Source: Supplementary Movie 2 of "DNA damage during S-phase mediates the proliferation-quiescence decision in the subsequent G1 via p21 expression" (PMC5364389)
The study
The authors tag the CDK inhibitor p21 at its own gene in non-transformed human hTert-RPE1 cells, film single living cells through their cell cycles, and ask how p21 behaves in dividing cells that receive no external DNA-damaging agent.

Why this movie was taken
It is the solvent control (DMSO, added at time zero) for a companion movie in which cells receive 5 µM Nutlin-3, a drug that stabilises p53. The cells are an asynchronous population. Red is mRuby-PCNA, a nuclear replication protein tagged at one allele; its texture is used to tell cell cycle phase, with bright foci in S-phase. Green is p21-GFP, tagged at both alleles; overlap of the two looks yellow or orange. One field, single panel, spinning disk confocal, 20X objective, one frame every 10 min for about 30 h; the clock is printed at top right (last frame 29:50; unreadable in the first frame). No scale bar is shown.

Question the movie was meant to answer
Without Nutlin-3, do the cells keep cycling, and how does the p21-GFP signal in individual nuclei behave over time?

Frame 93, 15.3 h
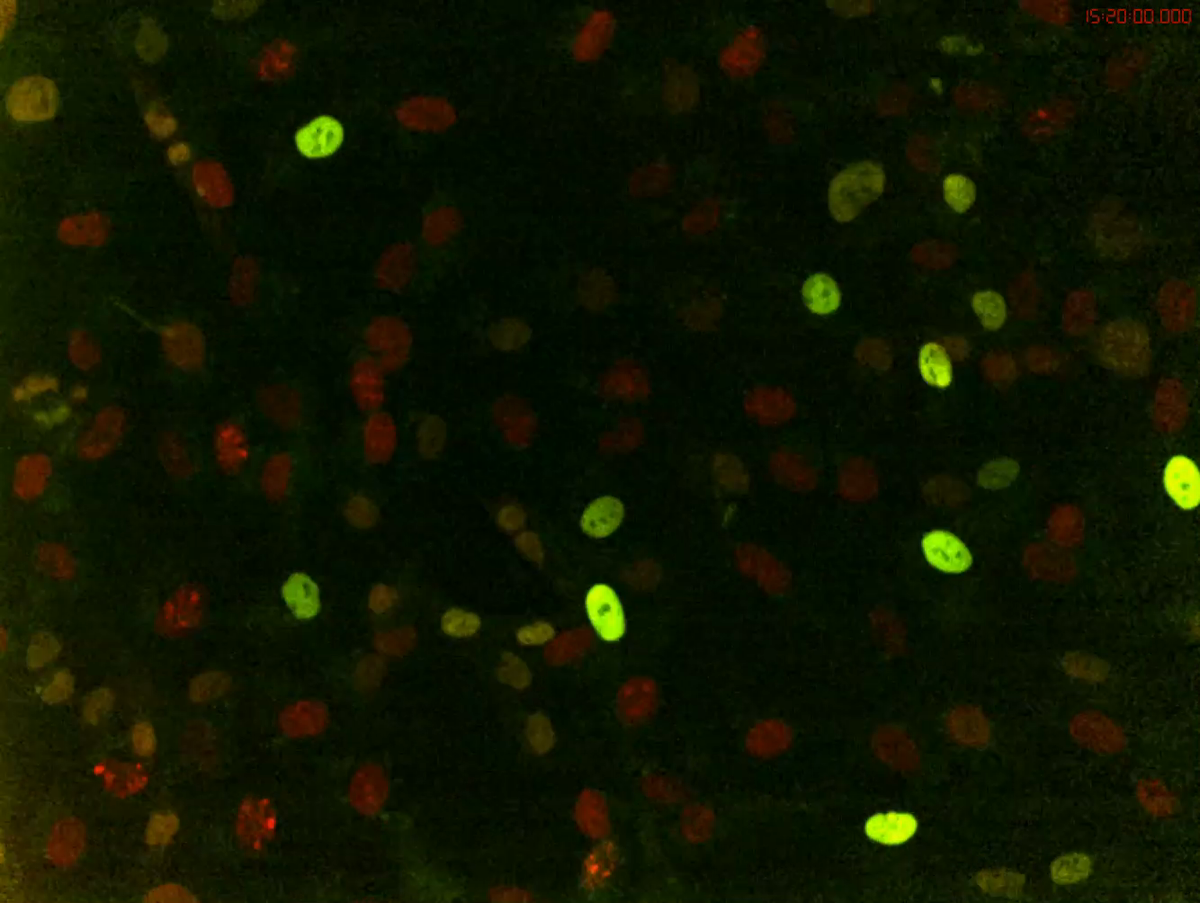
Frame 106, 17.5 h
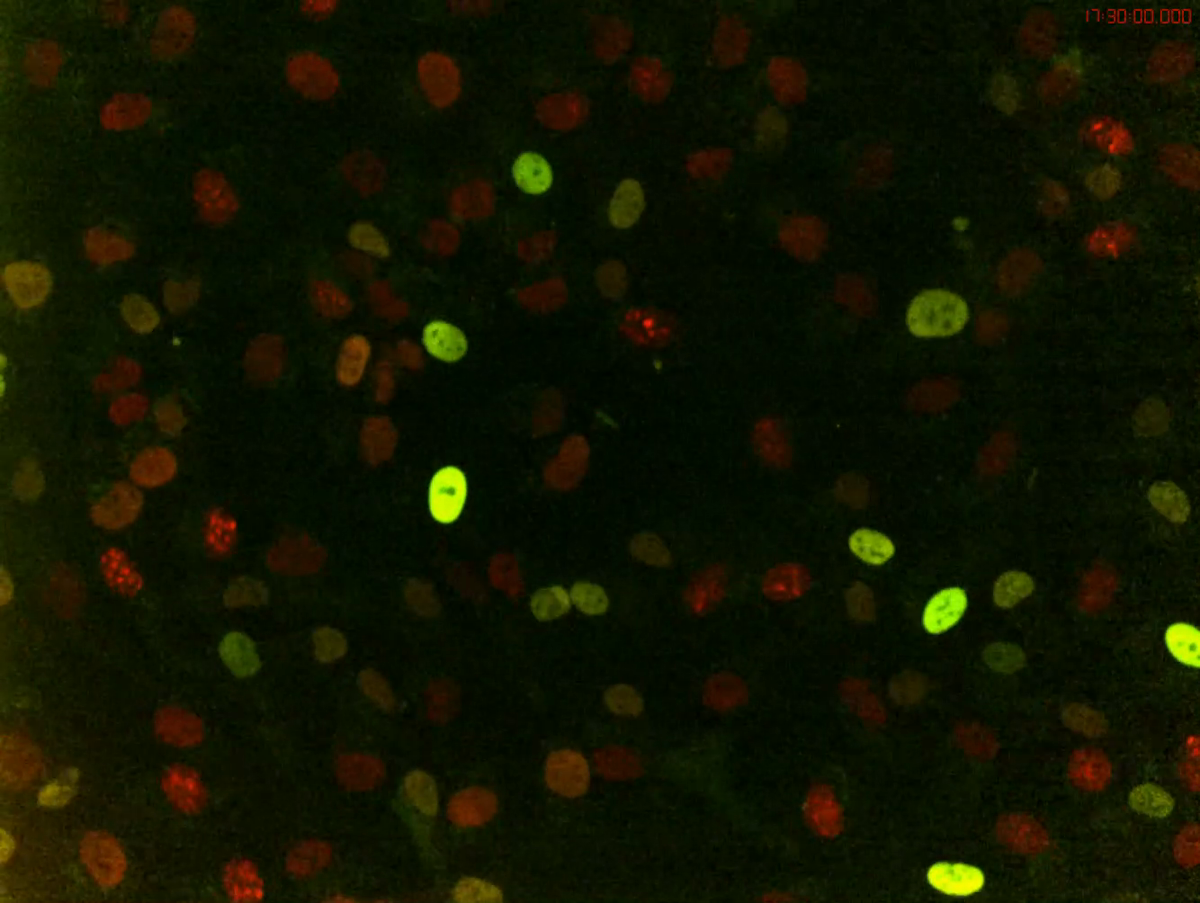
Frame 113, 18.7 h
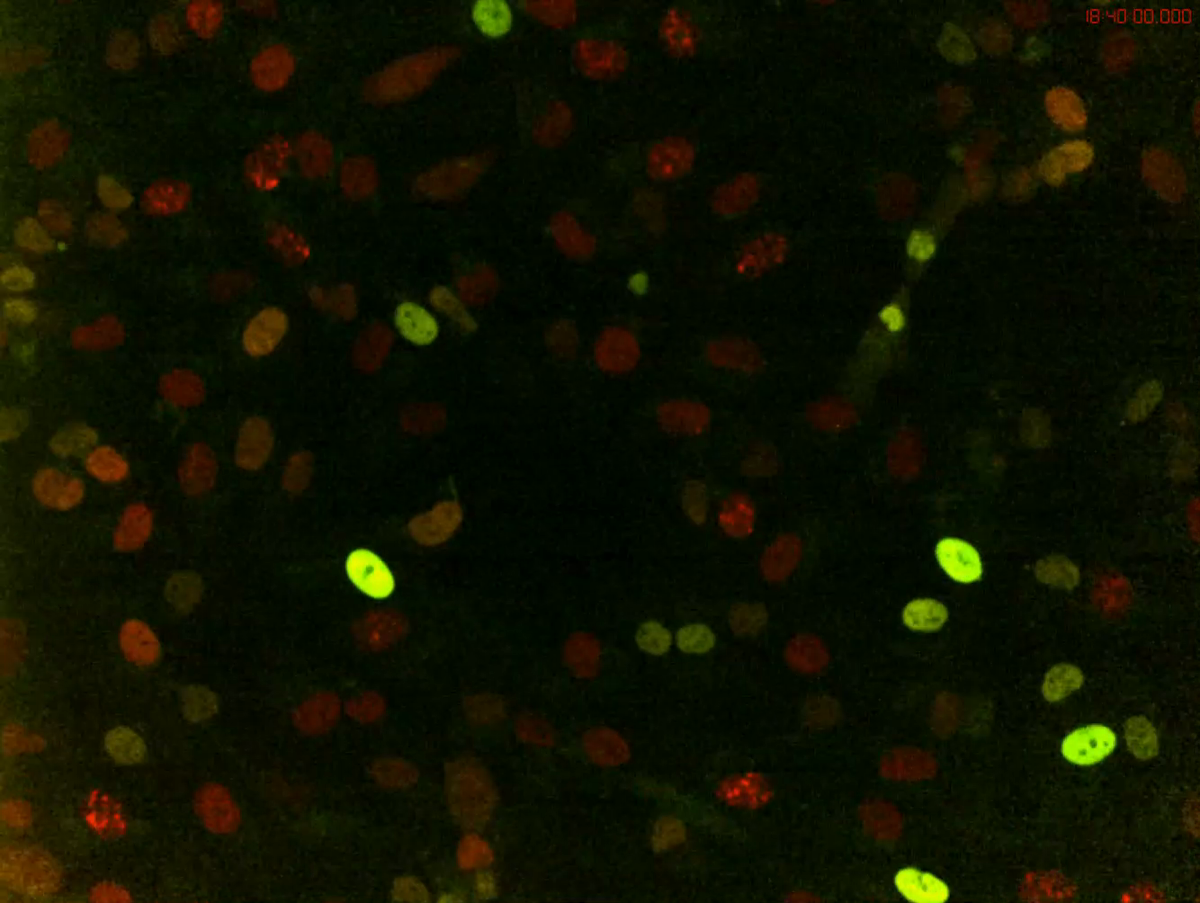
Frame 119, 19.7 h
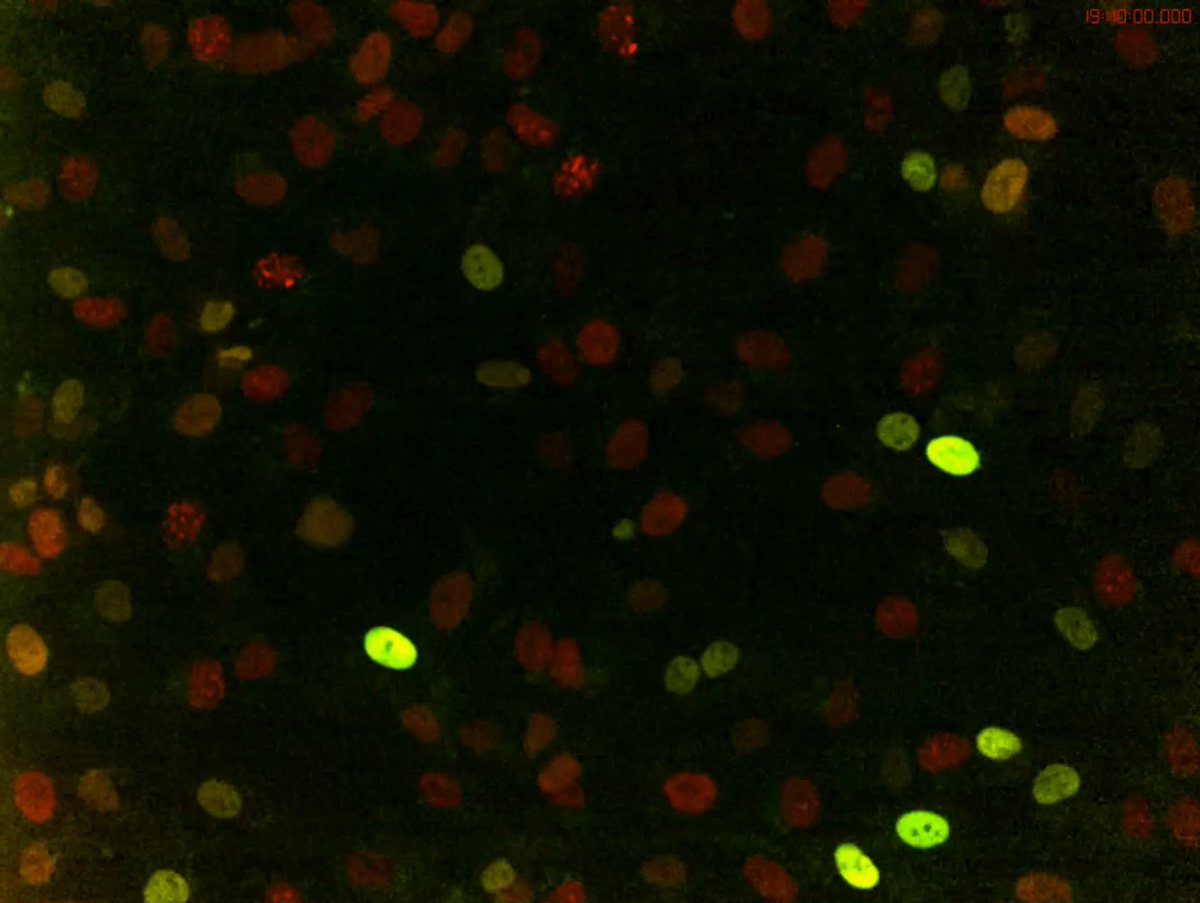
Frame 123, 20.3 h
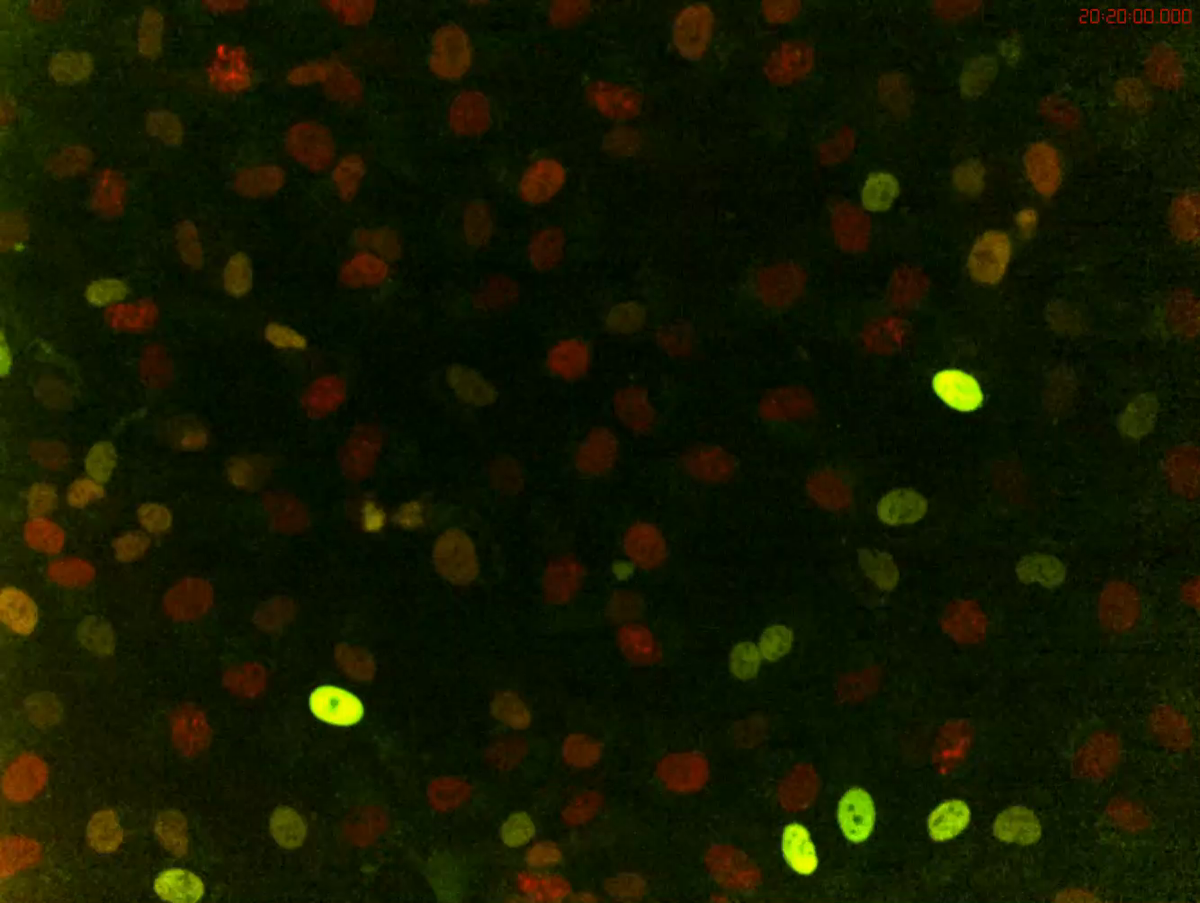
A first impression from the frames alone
A p21-high cell empties its p21, replicates, remakes some p21 in G2 and divides. Seen: p21 eases down for about two hours, then goes from bright to background between 16.5 and 16.8 h with the PCNA nucleus in place. PCNA foci follow by 22-23 h and are gone by 23.2 h. Modest p21 returns, the envelope breaks down by 27.3 h and two p21-positive nuclei follow. Known: CRL4-Cdt2 and SCF-Skp2 can destroy p21 around S-phase entry. Inference: the bright p21 marked a reversible G1 delay, and the threshold for leaving it may be set by the balance of p21 and CDK2, not by peak p21 alone.

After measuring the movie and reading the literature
A p21-bright cell clears p21, replicates, divides
One cell holding a lot of the brake protein p21 lost it slowly and then almost at once, copied its DNA, made some p21 again and divided, which is the p21 cycle the source paper already measures and plots.

A nucleus bright with p21-GFP drifts in from the top edge of the solvent-control field at about 12 h. Its p21 peaks near 15 h, falls from 147 to 58 display units over two hours, then from 58 to 3 in one 10-min frame, between 16.67 and 16.83 h. The nucleus stays in place, seen by its PCNA. At that moment 13 of 13 other bright nuclei keep their signal, so neither focus nor illumination explains it.

PCNA then climbs, from 16 units at 16.8 h to about 36 by 19-19.5 h. The authors use this rise to mark entry into S-phase, and their foci measure peaks late in S. The bright foci noted by the first reader run from about 21.6 to 23.2 h. I read them as late-S foci: replication probably began when p21 vanished, not five hours later. p21 returns to about 25 units, the envelope breaks down by 27.3 h, and two p21-positive daughters follow; the one that stays in view climbs from 63 to 102 units between 28.5 and 29.8 h. The observation is right, and the swap of nuclei proposed to refute it fails a frame-by-frame check.

The full sequence was traced in one cell only. The abrupt loss was seen in six cells of this movie, this one included, and in one cell of Movie 1. With Nutlin-3 I found one early loss and none in 12 later candidates viewed, nine others being unviewed. These are minimum counts from imperfect finders.

The source paper reports the behaviour in full. Fig. 1b plots one cell through the whole sequence, and Fig. 1f has high-p21 traces that return to baseline. Fig. 2f shows p21 declining while CDK2 activity rises, then dropping at S entry. Fig. 5a shows high-p21 control cells clearing p21, with Skp2 and Cdt2 depletion changing the two rates. Fig. 6d models exit from G1 as a bistable balance of p21 and CDK2. The first reader's mechanism is the paper's own.

Some parts go beyond the pixels. The cell's birth is off screen, so delay and arrest cannot be told apart; the paper finds only arrest needs p21. Nothing here separates peak p21 from the p21/CDK2 balance: persistent nuclei were brighter, close to saturation, which speaks against dismissing peak level. Display units forbid a true half-life.

The finding is real, ordinary and already published.

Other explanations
1. A p21-low neighbour replaced the bright nucleus, or another nucleus divided: under 3%; the track is clear at the drop and the eye check shows no swap. 2. Focus, illumination or stage artefact: under 2%; 13 of 13 other bright nuclei keep their signal at frames 101-102 and the PCNA nucleus stays in place. 3. Display black level makes the last step look faster or more complete: about 50% as a contribution; it prevents a true half-life. 4. p21 lost without replication, with S-phase starting only near 22 h: about 4%; PCNA climbs straight after the loss and foci vanish within about 2 h of appearing. 5. Exit from G1 set by the p21/CDK2 balance and not by peak p21: cannot be tested here; persistent nuclei were brighter and near saturation (raw mean about 217-227 of 255 against 195-200 for this cell), so peak level alone is not excluded. The balance idea is already the paper's model (Fig. 6d).

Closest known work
PMC5364389 (source, opened): nearest; same line, same sequence plotted in many cells, with ligase depletion and CDK2 reporter. Nothing is left as new except that this particular cell is not described. PMC5464964 (opened, passages): endogenous mRuby-PCNA with p21-mTurquoise2, single-cell p21 tracks after etoposide; p21 low or undetectable without damage. Not opened, abstract or opening only: PMC8630071 (NUCKS1-SKP2 axis, p21/p27 loss and S entry), PMC10673849 (p53 and p21 dynamics and proliferation heterogeneity), PMC11876327 (p21-dependent quiescence in lung cancer reporter cells).

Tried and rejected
The first segmentation missed the dim PCNA nucleus after the drop; adding a red threshold fixed it. A second cell (frame 138 at 390,169) has foci, regains p21 and divides at 27.0 h; it was kept apart, and its p21 before S was not traced. Automatic drop finder: 5 events in the main movie, but run time ended it at frame 121; 4 in Movie 1 (one convincing at 235-236; 191 and 234 are linking errors or edge losses, 212 not viewed); 2 in Movie 3, where it stopped at frame 72 (frame 21 real, 39 a linking error). In a check, main event 76 fades in both channels and may be loss of focus. A looser finder over whole frames gave 12 raw candidates in 3,070 bright nucleus-frames of the main movie and 21 in 11,878 of Movie 3 from frame 60. It does not discriminate by itself: on the pictures 12 of 12 Movie 3 candidates viewed were overlaps, edge losses or debris, 9 were not viewed; in the main movie one more looked real (frame 155-156), and 5 of 6 viewed were not. The finders also missed the clear case at 118-121, so counts are minima. That second case could not be followed to division because a neighbour comes close at frames 121-122.

